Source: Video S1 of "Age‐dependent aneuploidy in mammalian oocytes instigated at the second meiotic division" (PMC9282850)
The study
The authors compare chromosome segregation in the second meiotic division in oocytes from young adult (11–13 weeks) and aged (47–50 weeks) C57BL/6NCrl female mice, following individual chromosomes and their centromeres in live cells.

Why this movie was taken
It is a representative live oocyte from an aged mouse. The oocyte, arrested at metaphase II, was activated with 10 mM strontium chloride at 37°C and filmed by confocal microscopy. Red: chromosomes (H2B-mCherry). Green: centromeres (EGFP-CENP-C). The blue spheres are added markers, in this series placed on the two sister centromeres of one chosen chromosome. Single panel, probably a maximum projection of 17–19 planes 1 µm apart; images taken every 1.5–3 min. The printed clock is min:sec relative to anaphase II onset (−42:45 to 12:03). The printed words are the authors' category for the movie. The scale bar length is uncertain (5 µm in the related figure; 10 µm in the legend of another video).

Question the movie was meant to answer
How are the chromosomes, and the marked sister centromere pair, positioned and how do they move before and after time zero?

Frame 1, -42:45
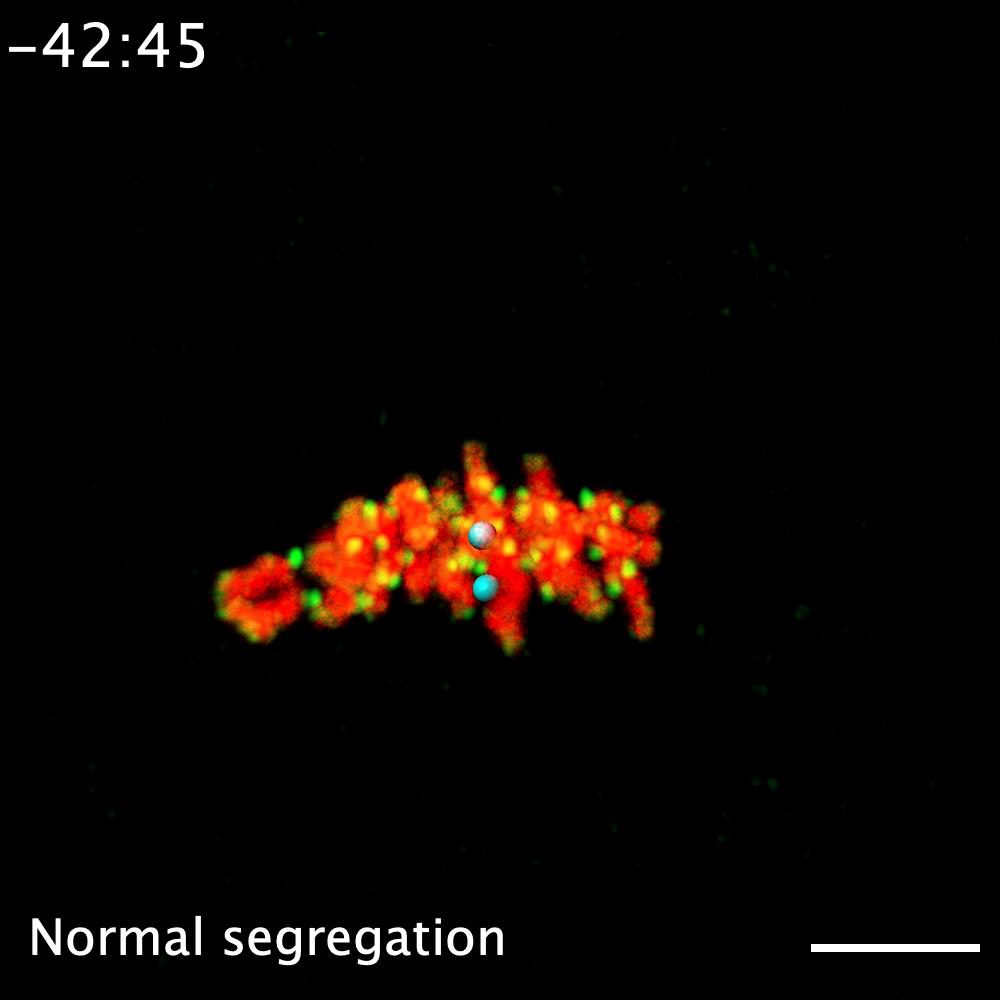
The oocyte is still holding its chromosomes at metaphase II, each as a pair of sister chromatids joined mainly near the centromere. H2B-mCherry shows them gathered in a slightly arched plate seen edge-on, so the unlabelled spindle probably runs across the plate's short dimension, with a pole on either side.

Mouse centromeres lie almost at the chromosome ends, and CENP-C marks the base on which kinetochores assemble to bind microtubules. Sister kinetochores should attach to opposite poles, while pericentromeric Rec8 cohesin resists their pull. From other work, strontium triggers calcium release that destroys Emi2, freeing APC/C to degrade securin and cyclin B; separase then cuts the cohesin. Cohesin declines with maternal age, so the experiment asks whether sisters in aged oocytes stay paired, correctly oriented and able to part on time.

The marked sister centromeres lie mid-plate, one toward each presumed pole, as expected for bioriented sisters under tension, though attachment itself is not visible. At the plate's edge, one chromosome turns its two separated CENP-C foci inward and its arms outward. Several other arms project poleward, which need not mean misalignment, because the centromeres set the alignment. No sister sets have separated, consistent with a time well before anaphase.

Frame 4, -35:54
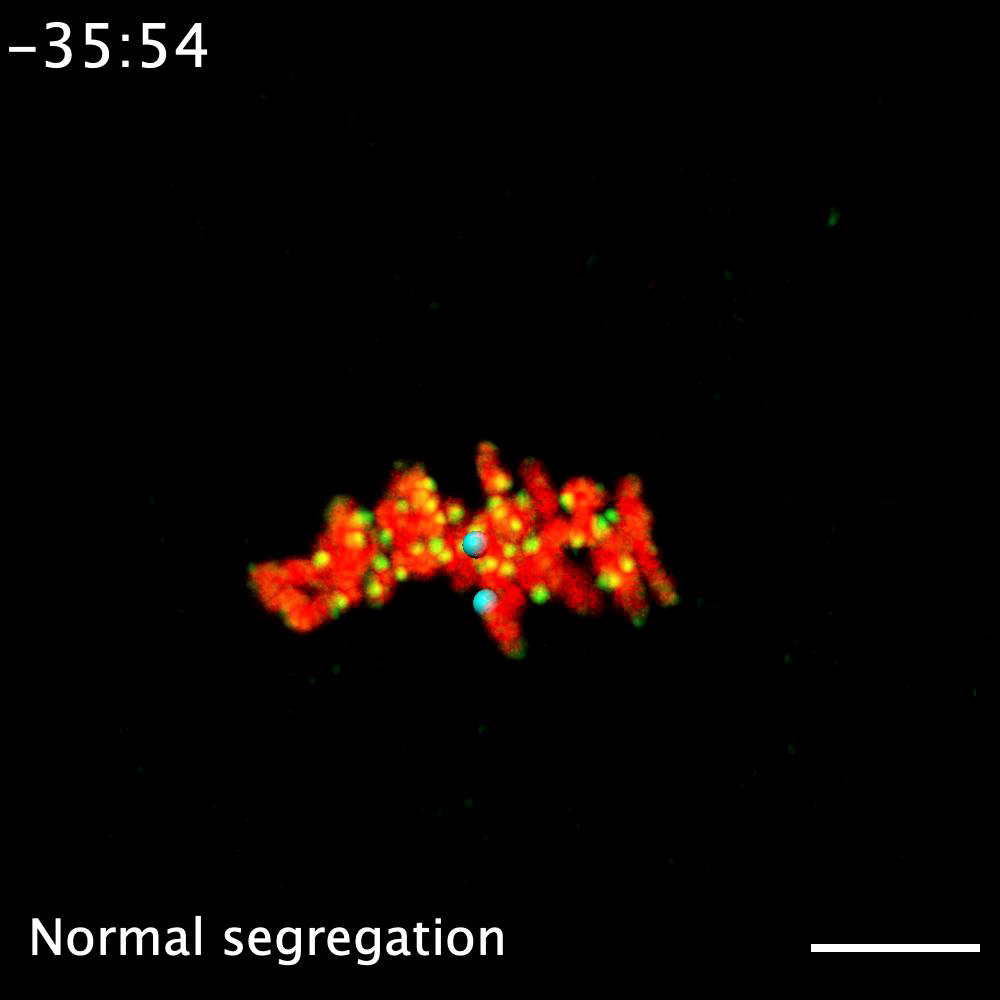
The oocyte is still in metaphase II. Cohesion is holding the sisters together while the spindle shifts chromosomes within the plate. The marked CENP-C pair stays mid-plate along the presumed spindle axis. Its spacing narrows slightly by -38:11, then ends somewhat wider than at the start. This looks like ordinary stretch and recoil of a bioriented pair, although tilt in the projection could contribute, and one wider reading does not show cohesion loss.

The clearest movement is at the plate's edge, where the outlying chromosome draws in against its neighbours, mostly by -38:11. Its two centromeres stay on opposite sides of the presumed equator, so the kinetochore pair probably keeps its orientation as it slides sideways, perhaps moved by surrounding microtubules; slight plate rotation could also shorten the apparent gap. Near the opposite edge, chromosomes spread around a small clear space. No sister sets part, so any strontium-triggered APC/C activity has not yet led to visible separation.

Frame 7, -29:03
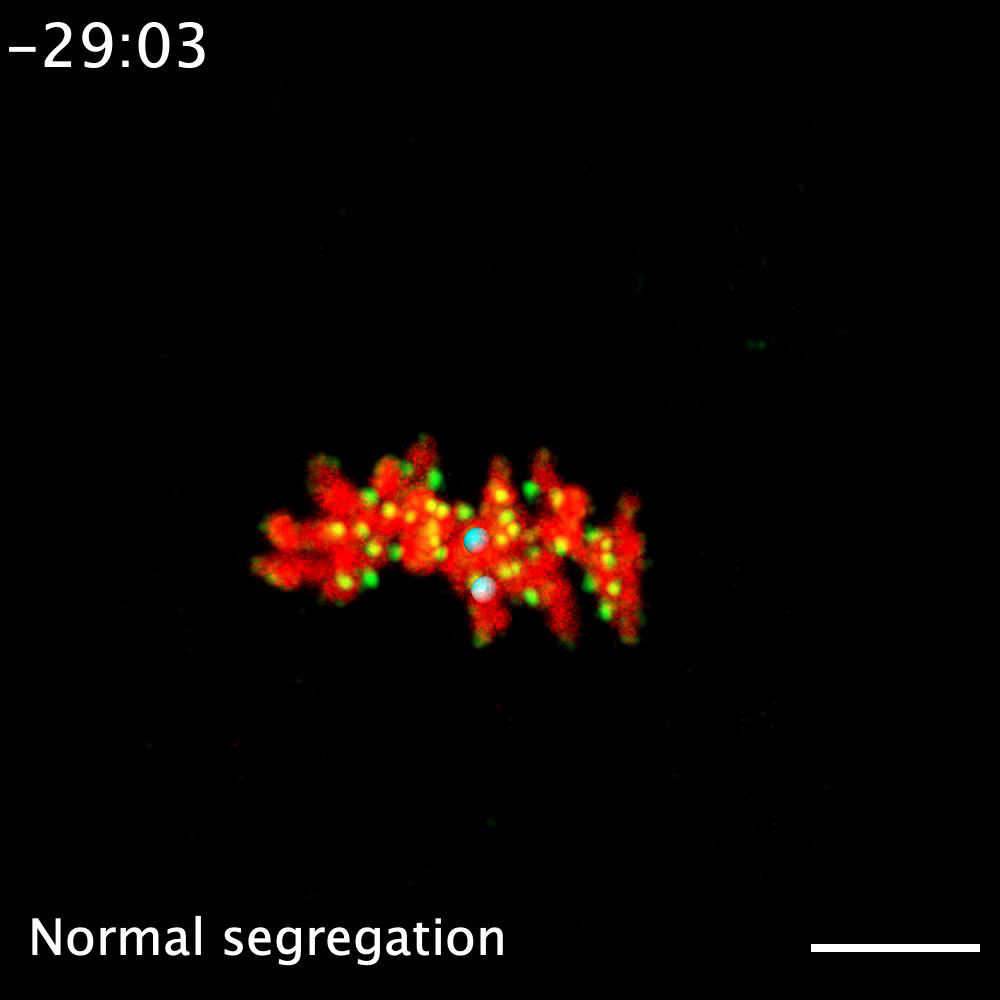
The oocyte remains in metaphase II, and its spindle is still adjusting the chromosomes while centromeric cohesion holds the sisters together. The marked CENP-C pair stays mid-plate and aligned with the presumed spindle axis, but its spacing shrinks by roughly one-sixth, mostly by -31:20. The earlier widening has therefore reversed, which supports elastic stretch and recoil over progressive cohesion loss, although tilt in depth could contribute.

The plate becomes slightly more compact from edge to edge, mainly between -33:37 and -31:20. At one edge, a slanting chromosome swings toward the spindle axis, and the clear space beside it opens into a cleft. At the other edge, the outlying chromosome's arms end up as two splayed prongs. This fits known biology: sister arms lost their cohesion at anaphase I, so they can spread while the centromeres stay linked. Microtubule pulling and pushing on arms probably drive these movements, though slight plate rotation could mimic some of them. No sister sets move apart, so visible anaphase has not begun.

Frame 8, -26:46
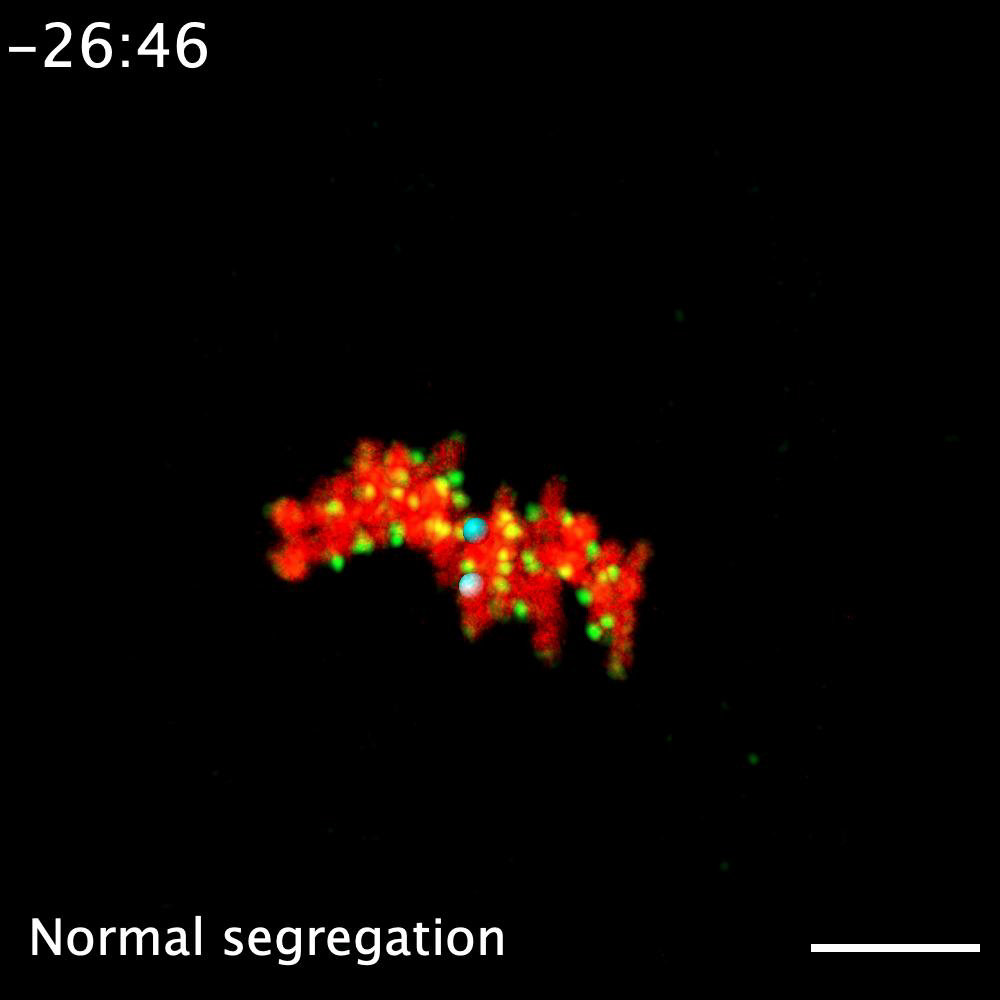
The whole metaphase II plate is turning in the imaging plane, which suggests that the spindle is pivoting with its chromosomes still attached. The plate's long axis and the line joining the marked CENP-C pair swing the same way by roughly ten degrees, so the pair stays nearly perpendicular to the plate. In other work, activated mouse eggs rotate the spindle using cortical actomyosin, mostly around anaphase. An early spindle adjustment is possible here, but drift of the whole oocyte would look the same.

The marked sisters move about a tenth further apart, recovering part of the earlier narrowing. That is within the stretch and recoil already seen, and change in tilt could contribute.

The plate also bends: chromosomes on the outlier's side shift toward one presumed pole, deepening the hollow on the opposite face. The outlier's two arms remain splayed at the edge. No sister sets separate, so centromeric cohesion still appears to hold.

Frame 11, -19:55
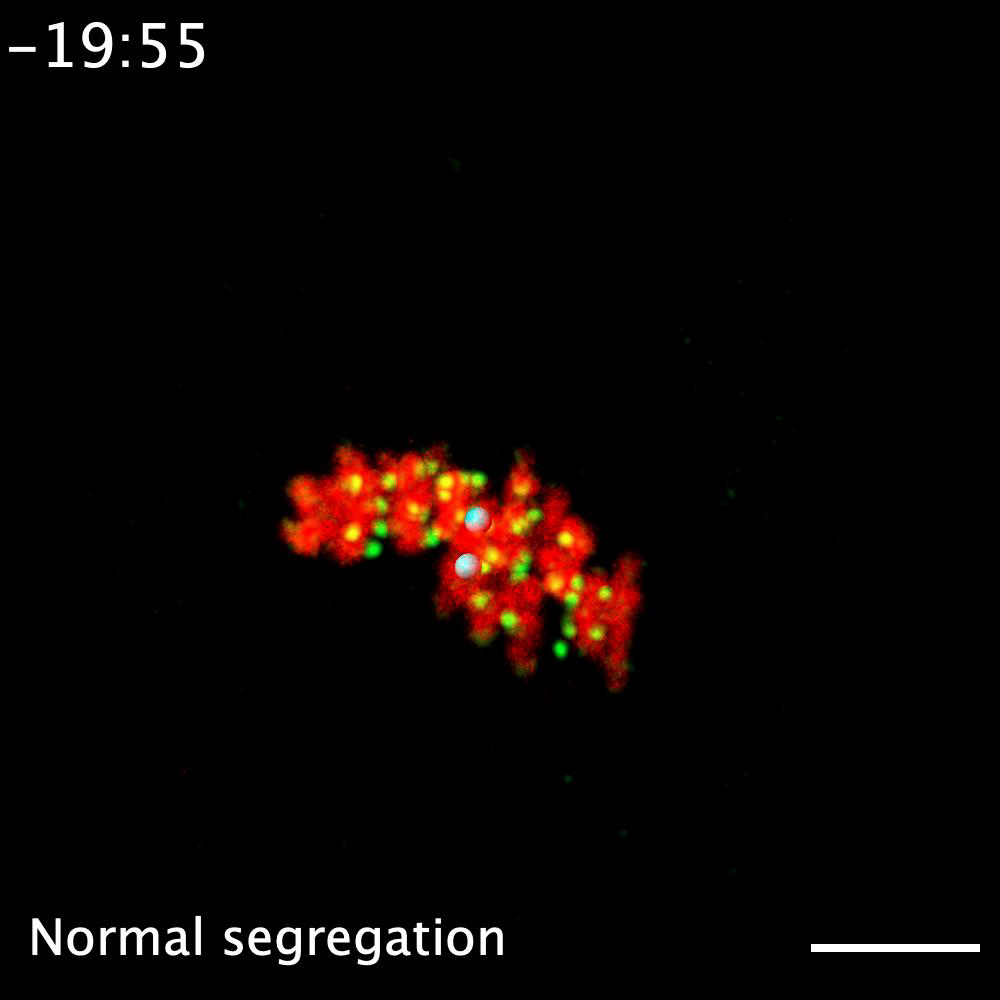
The oocyte is still in metaphase II, with its chromosomes continuing to shuffle inside a spindle that keeps its overall arrangement. The marked CENP-C pair stays mid-plate, but its spacing shrinks by about one-eighth, mostly between -24:29 and -22:12, reversing the last widening. Repeated widening and narrowing fits an elastic, cohesin-held linkage between kinetochores whose microtubules grow and shrink, though tilt in depth may contribute.

The plate resumes its turn, mainly after -22:12, and the marked pair swings with it in the same direction. That again suggests a pivoting spindle, but whole-oocyte drift remains possible.

Chromosomes near the edge opposite the former outlier separate from the central group, leaving a cleft that partly closes by -19:55. This is sideways movement of whole chromosomes, not sisters parting. Beside the cleft, one CENP-C focus ends up projecting poleward beyond the visible chromatin; its kinetochore is probably being pulled, stretching thin pericentromeric chromatin. No coordinated poleward movement of sister sets is visible.

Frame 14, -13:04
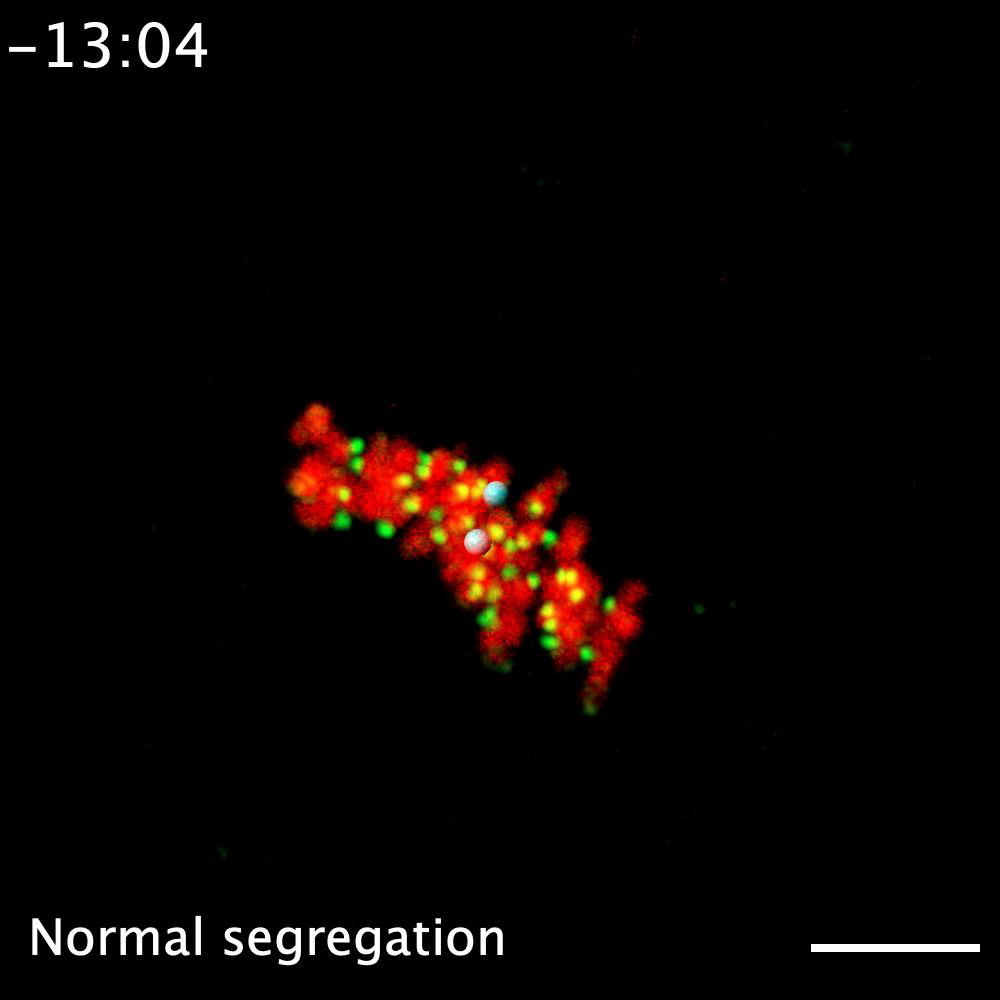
The spindle appears to keep pivoting while centromeric cohesion still holds sisters together at metaphase II. The plate's long axis and the marked CENP-C pair turn in the same direction by roughly ten degrees, with the pair's turn concentrated between -17:38 and -15:21. The pair therefore stays mid-plate and nearly perpendicular to the plate, as expected if a bioriented chromosome is carried with its spindle, though drift of the whole oocyte is still not excluded.

The marked sisters move about an eighth further apart by -17:38, draw back by -15:21, then widen slightly. This reversal argues against progressive cohesion loss; elastic stretching or a changing tilt in depth would both produce it.

The cleft near the plate's edge closes and reopens by -13:04, so chromosomes there are still shifting sideways. The projecting CENP-C focus stays clear of visible chromatin at -17:38, draws closer by -15:21 and lies against chromatin only by -13:04. Its poleward pull therefore lasted several minutes before relaxing. At the opposite edge, one splayed arm swings further poleward. No sister sets separate, so any securin loss has not yet produced visible anaphase.

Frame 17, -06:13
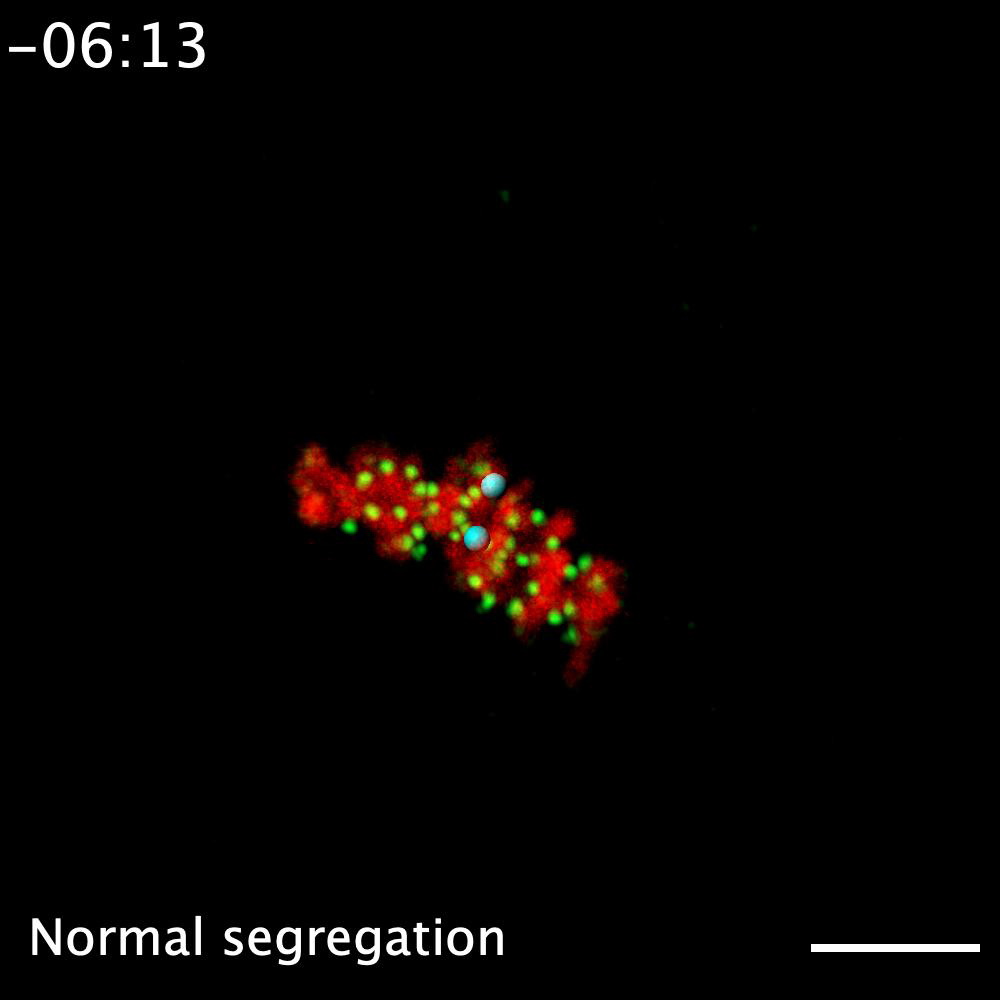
The chromosomes are drawing into a tighter metaphase II plate, with centromeric cohesion still holding sisters together about six minutes before anaphase. The cleft near one edge narrows by -08:30 and is largely filled by -06:13 as its flanking chromosomes close up. At the opposite edge, the swung-out arm draws back toward the plate, mostly by -10:47. Spindle microtubules probably move these chromosomes sideways, though a change in plate tilt could also make it look more compact.

By -06:13, many CENP-C foci form two loose rows flanking the plate's midline, as expected if most sister kinetochores face opposite poles; dimmer H2B-mCherry makes the rows easier to see. The rows have not moved apart as sets, so this is alignment rather than separation.

The marked sisters widen by about a tenth, return, then widen slightly again, so the reversible changes continue. The earlier pivot has stopped: the marked axis turns back only about three degrees. The plate's long axis swings back further, about seven degrees by -10:47, partly because its edge chromosomes have rearranged. Securin loss may be under way, but visible sister separation has not begun.

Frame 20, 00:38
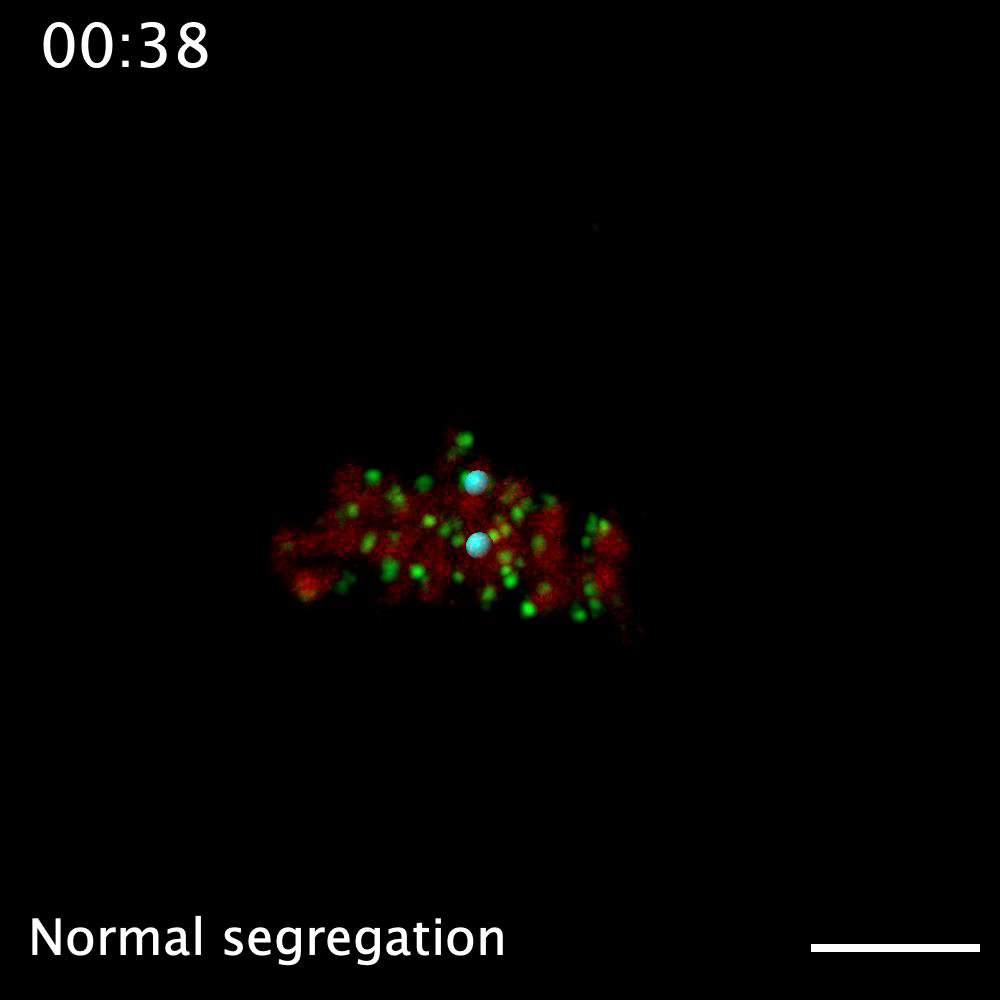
The oocyte has just reached the authors' anaphase onset, when separase should be cutting the remaining centromeric cohesin. The marked CENP-C pair keeps nearly constant spacing until -01:39, then widens by about one-seventh by 00:38. This coincides with the expected loss of linkage, but it barely exceeds the widest earlier spacing, so only continued widening would confirm separation. Other foci also spread more broadly along the presumed spindle axis, yet there are still no two distinct chromatid sets.

The whole plate now swings back: plate and marked pair turn together by about twenty degrees, opposite to the earlier pivot and undoing most of it. In other work, activated eggs start spindle rotation after anaphase onset, as the furrow ingresses (PMC8448345). A reversal before the sets part does not match that well, so rocking of the spindle or drift of the whole oocyte is more likely.

Beside the marked pair, chromatin with a CENP-C focus juts poleward by -03:56 and stays there, with a dimmer second focus visible later. It may be a chromosome shifted off the equator, but overlap prevents me from assigning its sisters. H2B-mCherry and CENP-C dim together until -01:39, then begin to recover, so the plate probably lay deeper for a while rather than losing chromatin.

